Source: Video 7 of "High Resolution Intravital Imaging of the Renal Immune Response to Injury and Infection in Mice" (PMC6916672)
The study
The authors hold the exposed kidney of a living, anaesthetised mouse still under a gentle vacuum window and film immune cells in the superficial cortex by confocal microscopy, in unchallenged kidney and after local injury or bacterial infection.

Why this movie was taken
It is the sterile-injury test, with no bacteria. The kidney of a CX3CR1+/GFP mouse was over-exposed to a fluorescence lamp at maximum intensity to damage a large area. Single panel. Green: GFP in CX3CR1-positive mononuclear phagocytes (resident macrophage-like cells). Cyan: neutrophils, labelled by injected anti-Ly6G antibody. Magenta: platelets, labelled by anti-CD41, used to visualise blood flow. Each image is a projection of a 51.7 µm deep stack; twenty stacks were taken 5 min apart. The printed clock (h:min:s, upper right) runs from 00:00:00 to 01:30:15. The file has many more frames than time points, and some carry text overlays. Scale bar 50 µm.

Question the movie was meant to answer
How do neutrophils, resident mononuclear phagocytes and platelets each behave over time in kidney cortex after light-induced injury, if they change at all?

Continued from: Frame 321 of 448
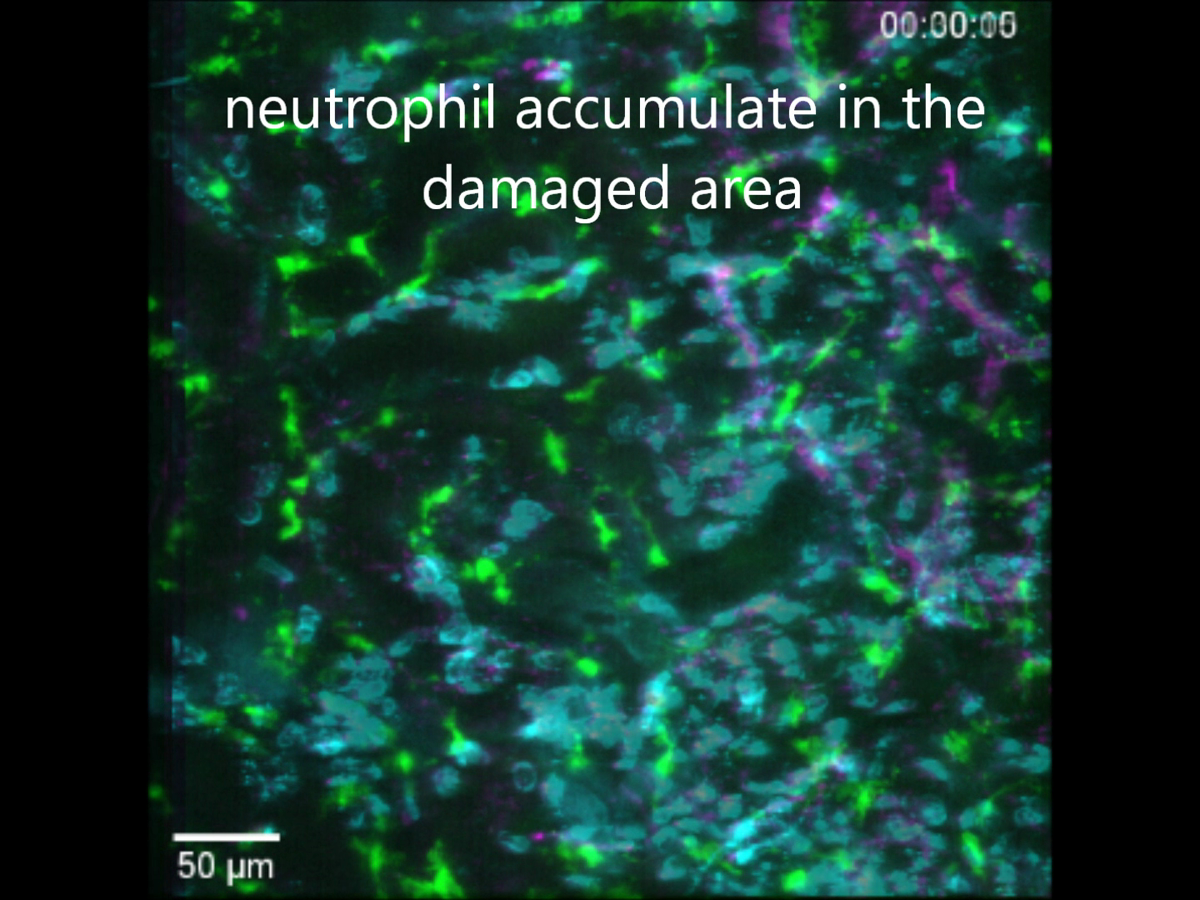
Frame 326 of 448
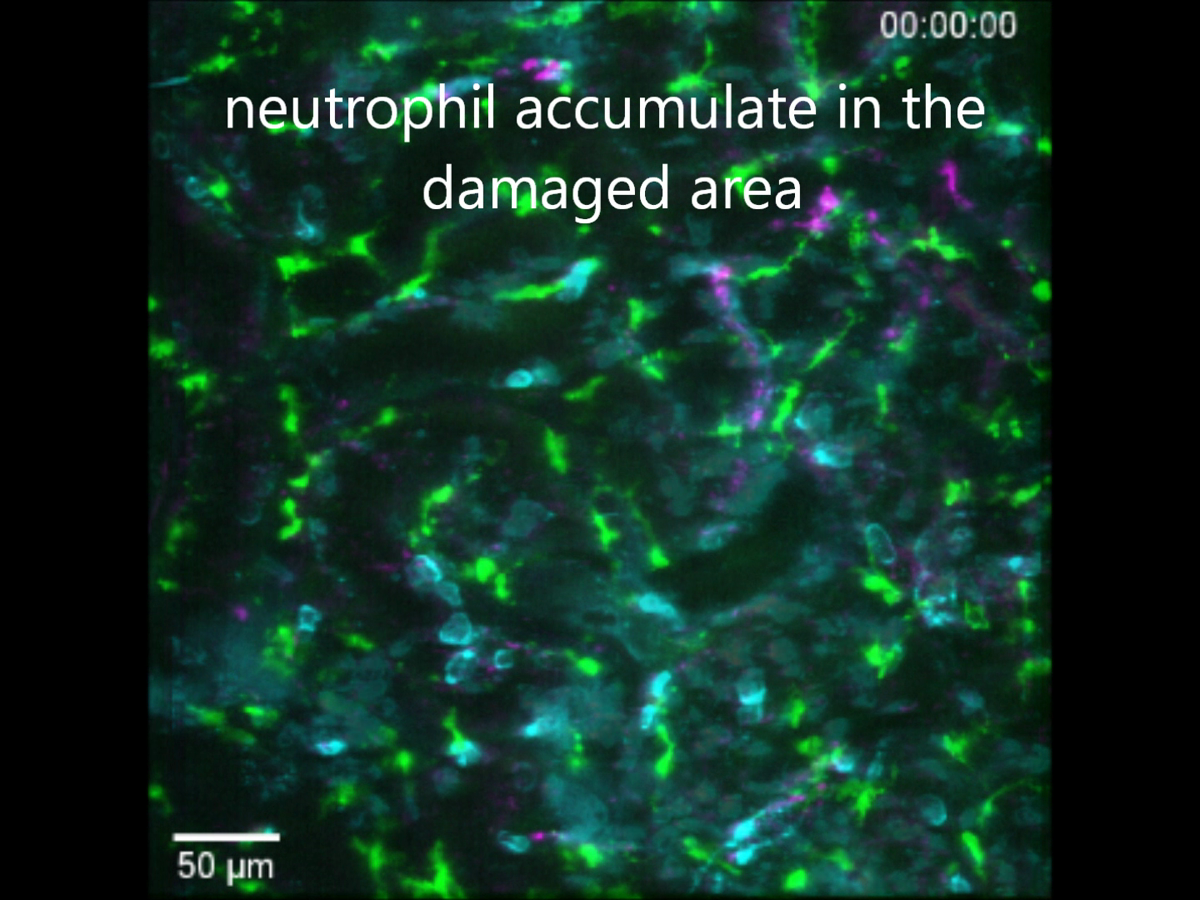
The neutrophils have not dispersed: the dissolve is nearly back to zero, and the faint Ly6G shapes packed around the dark tubule are leftover late swarm. Against them, the zero-time neutrophils stand out as separate, surface-outlined cells, including an oval one near the platelet tangle, a short column beside a CX3CR1-GFP phagocyte and the oblique row. The spots that kept their brightness hold or gain as the late stack fades, so they are mainly zero-time cells.

Beaded CD41 runs alongside the oblique row, so platelets and neutrophils probably shared a capillary from the start. CD41 falls in the diagonal vessel and tangle but strengthens in small patches above them, so some platelet sites were gained while others were lost, as expected if adhesion redistributed flow.

Many phagocytes stay matched, but near the tangle a hollow GFP outline and sharper processes emerge. The zero-time phagocytes there were more complete than the late ones, consistent with damage or local remodelling, although masking by neutrophils or a depth shift could contribute.

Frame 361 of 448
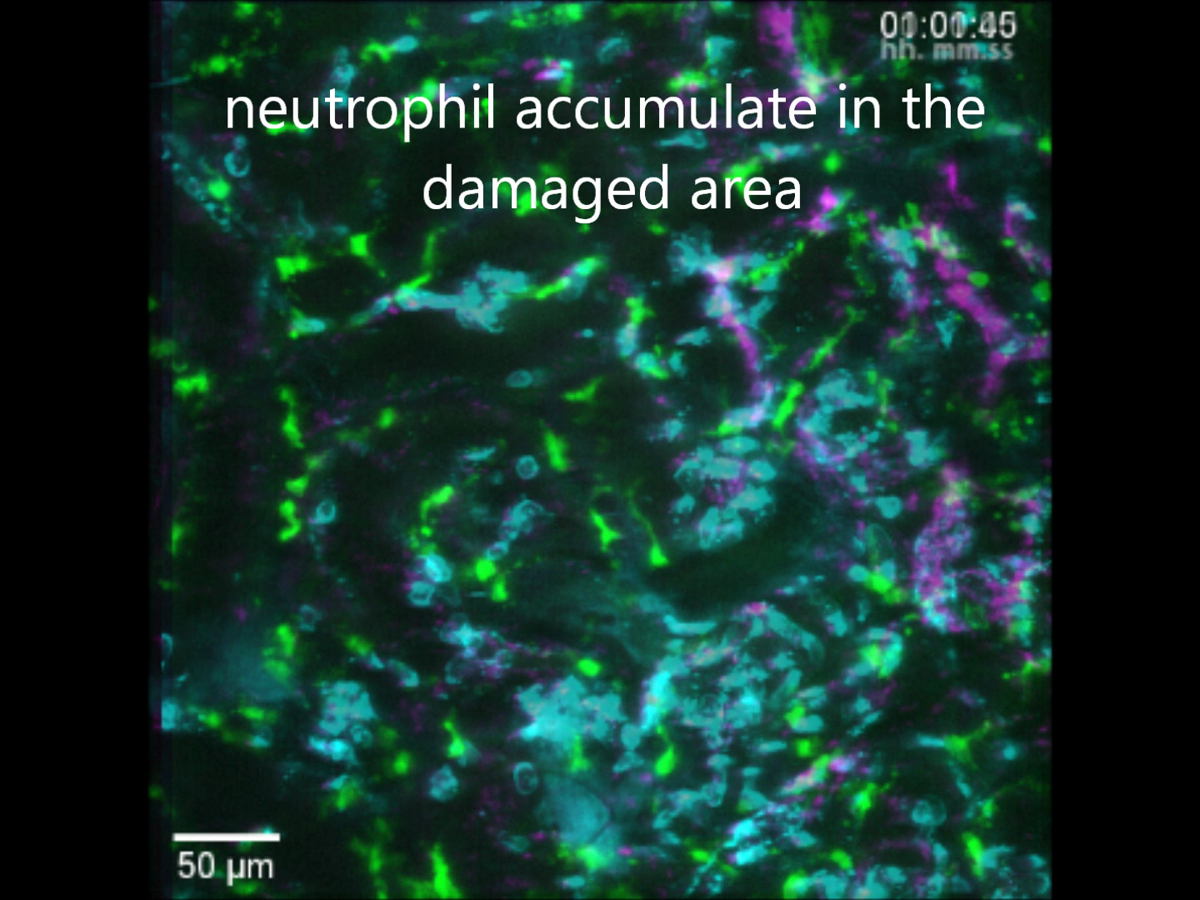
The response has not surged again: the authors hold the clean zero-time stack, then dissolve it toward the 61-minute one, so this repeats the first-hour comparison and gives no rate. What it adds is a hint about order.

In the capillary tangle, a few surface-outlined Ly6G-positive neutrophils already sit at zero among sparse CD41 beads. Dense platelet signal then filled the tangle between about 14 and 33 minutes, before most of its neutrophils arrived. Above the dark tubule, a short CD41 patch is present at zero with few neutrophils, and platelets and neutrophils then increased there together as the central cluster assembled. Adherent platelets could therefore help capture neutrophils, as in inflamed venules of muscle [PMC4859536], or obstructed flow could hold both, although projection could superimpose them.

The oval neutrophil near the tangle and the cup-shaped one below the tubule fade, so they probably moved or left. Most CX3CR1-GFP phagocytes around the tubule hold their sites while neutrophils pack between them.

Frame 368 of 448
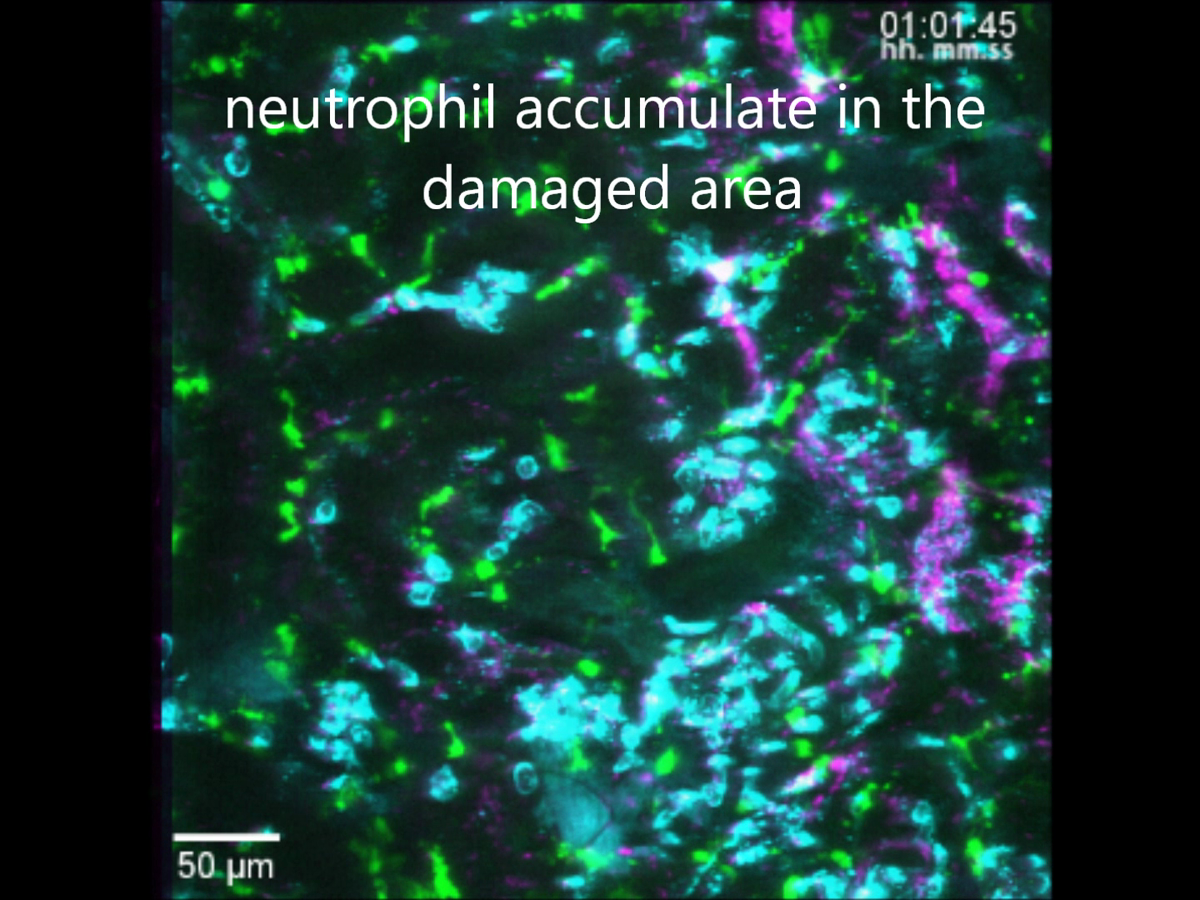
Nothing new happens in the cells here. The dissolve simply clears to the 61-minute stack, so the late brightening of Ly6G and CD41 is the blend finishing, not a burst of recruitment.

The clean stack helps with the central cluster. CD41 grains lie between its separable neutrophils and across a wider area than the zero-time patch, so platelets accumulated with the neutrophils, although their signal is far weaker than in the diagonal vessel or tangle. Retained platelets could help hold neutrophils there, but other cues are probably needed too.

The oval neutrophils above the dark tubule and near the tangle disappear, consistent with movement or departure. The zero-time cup-shaped neutrophil below the tubule is lost too, replaced by packed cells, while a curved neutrophil along the tubule's lower border sharpens and so belongs to 61 minutes.

Many CX3CR1-GFP phagocytes, including the long-process pair, keep their sites. Some processes near the upper tubules are shorter or beaded, from local retraction or a depth shift, and beading is strongest beside the damage.

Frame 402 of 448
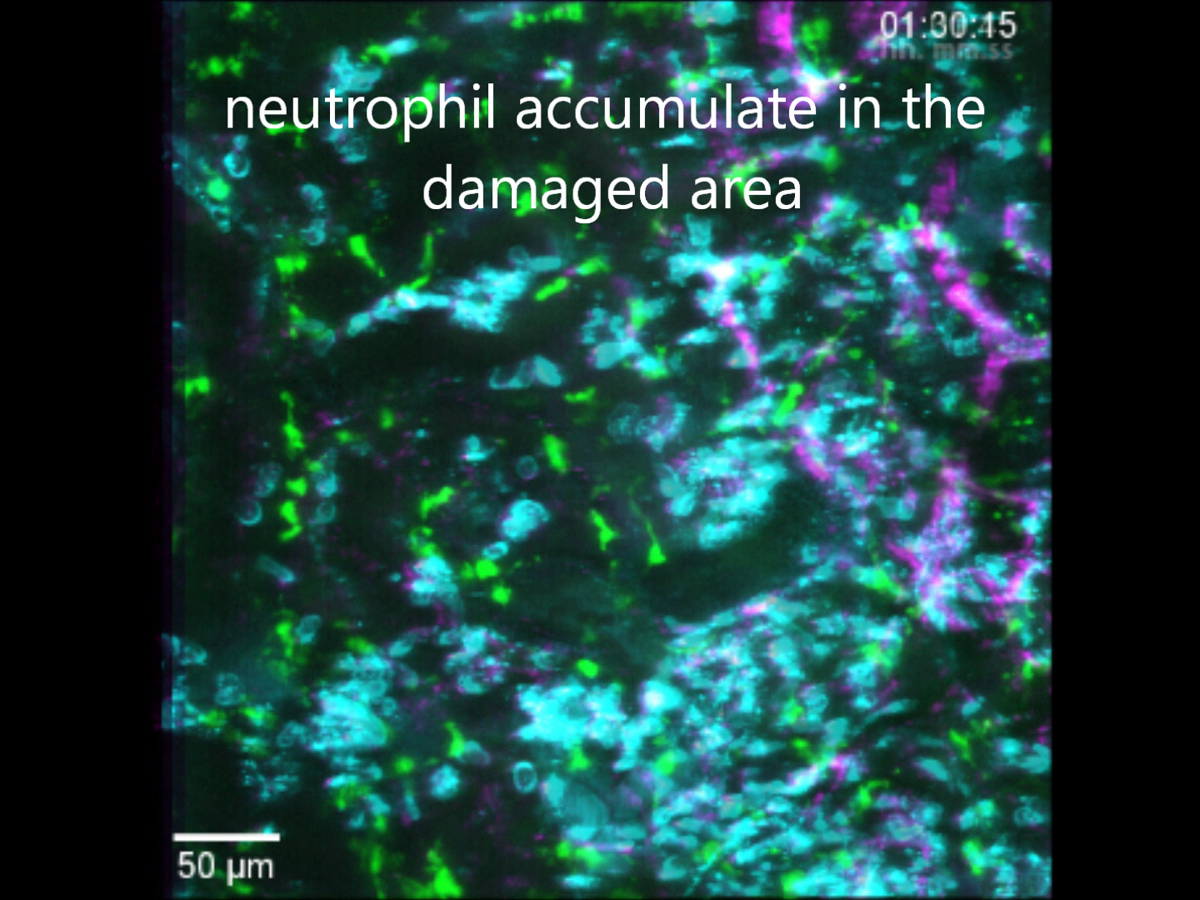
Neutrophils keep accumulating through the last half hour, but this is the same comparison as before: the 61-minute stack is held, then dissolves into the 90-minute one, so the sudden brightening gives no rate.

In the central cluster, late Ly6G-positive cells appear in gaps between the 61-minute cells and cover some of the CD41 among them. The platelet signal itself stays about level there, so the cluster fills in without needing much further platelet deposition. The capillary tangle likewise keeps its CD41 while Ly6G mixes in, suggesting neutrophils entering an existing platelet deposit, though blending exaggerates overlap. In the lower swarm, by contrast, CD41 grains still rise along with the neutrophils. New neutrophils also emerge beside phagocytes away from the main swarm.

The dark tubule's interior stays largely clear, so its wall probably still limits neutrophil entry. Most CX3CR1-GFP phagocytes, including the long-process pair, overlay themselves between 61 and 90 minutes, again favouring residence over migration into the swarms.

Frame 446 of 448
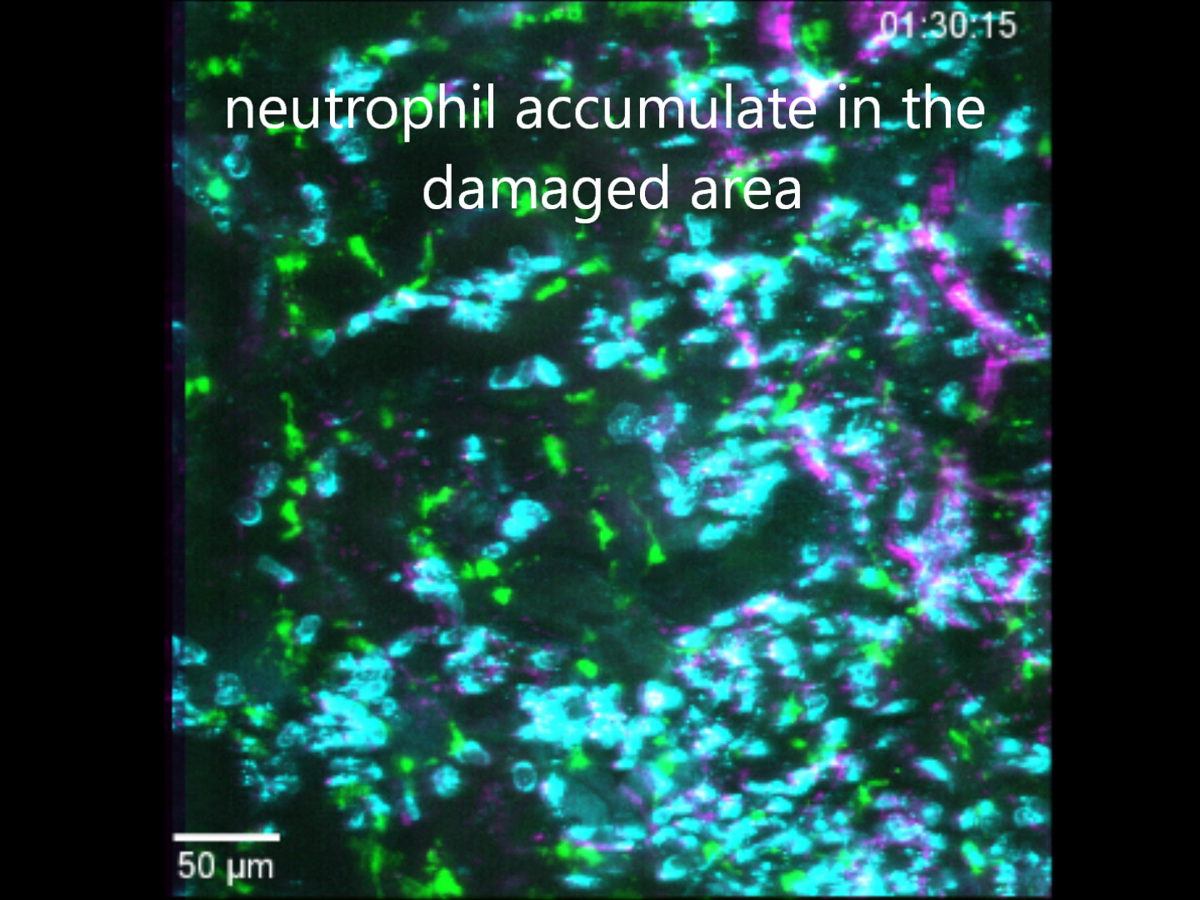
The cells do nothing new here: the dissolve clears to the 90-minute stack, which is then held, so sharper Ly6G signal is not a late burst of recruitment. The clean stack shows the lower swarm as many discrete, often elongated neutrophils around stationary CX3CR1-GFP phagocytes. A round neutrophil among the phagocytes beside the dark tubule vanishes with the 61-minute image, so individuals still moved or left while the population grew.

In the capillary tangle, CD41 and Ly6G stay intermingled without the blend, which supports a mixed platelet–neutrophil aggregate, although projection can still superimpose cells. Granular CD41 also remains throughout the central cluster and lower swarm, beneath the brighter Ly6G.

Overall, sterile injury was followed by sustained neutrophil swarming and lasting platelet accumulation, both heaviest toward the damaged area. Phagocytes showed little migration, but many beside the damage fragmented. Danger signals and neutrophil self-amplification probably drive the swarming. There is no uninjured kidney in this movie, but the far side of the same field gained far fewer neutrophils, so imaging or surgery alone is an unlikely cause.

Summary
Light-damaged cortex filled with neutrophils and platelets over 90 minutes, while most resident phagocytes stayed put and those beside the damage fragmented. At clock zero, a few dozen Ly6G-positive neutrophils were scattered along tubule borders and capillaries, and CX3CR1-GFP phagocytes formed an interstitial network. By 19 minutes neutrophils had increased, and between 24 and 33 minutes they formed local clusters that repeatedly regrouped. Clusters merged among the lower tubules between 47 and 52 minutes, then spread through 71 minutes. Neutrophil-covered area rose about sevenfold by 90 minutes with no sign of resolving, while tubule interiors stayed mostly clear and the far side of the field gained little. Platelet CD41 filled some vessels by 9–33 minutes and another from 47, and rose as fine grains within the swarms, with no net clearance. Danger signals probably activated endothelium to capture neutrophils, which may then have recruited others, as in swarms elsewhere [PMC7372224]. Platelet adhesion and stalled flow could add trapping. The later abrupt changes were dissolves between the 0, 61 and 90-minute stacks, not new responses.

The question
The movie answers this largely. Neutrophils clearly accumulate, cluster and keep rearranging (frames 1, 163 and 446), although five-minute gaps cannot separate crawling from arrival. Platelets accumulate progressively, mostly toward the damaged area; CD41 inside swarms is easily missed beneath Ly6G but is plain in the authors' copy without neutrophils. Adhesion and stalled flow cannot be distinguished. Resident phagocytes do not migrate into the swarms: away from the damage about two thirds of GFP bodies keep their sites, against two fifths beside it, where branched cells become beads. The authors call the network stable, which holds for most of the field. No pre-injury view is shown. Still, the sparse far side, and an uninjured kidney filmed for over an hour in the same study with only a handful of neutrophils, argue against surgery or imaging as the main cause.

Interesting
1. Platelets come first in the platelet-rich vessels. CD41 reaches half its rise about 13–22 minutes before Ly6G in the tangle, diagonal vessel and edge vessel (for example 20 against 35 minutes in the tangle), but the two rise almost together in the swarms. In inflamed muscle venules, adherent platelets capture neutrophils [PMC4859536]; blocked flow could also explain it. The order is fairly certain, its cause is not. Platelet depletion or P-selectin blockade, with a plasma dye, would test it.

2. Neutrophils assemble at several shifting foci rather than condensing on one. Widespread damage may supply many competing cues, or blocked capillaries may trap cells. The pattern is clear; its cause is uncertain. Compare focal laser injury with broad injury, and block the leukotriene B4 receptor while mapping perfusion and dead cells.

3. Phagocytes beside the damage break up, with separate GFP pieces rising from about 37 to over 50 within 20 minutes, before the large swarms form. Macrophages can prevent swarming by cloaking wounds in other tissues, so losing them here may matter, or they may simply be bystander casualties. The beading is fairly certain, though a depth shift could add to it; its role is unknown. A death dye, and phagocyte depletion before injury, would help.

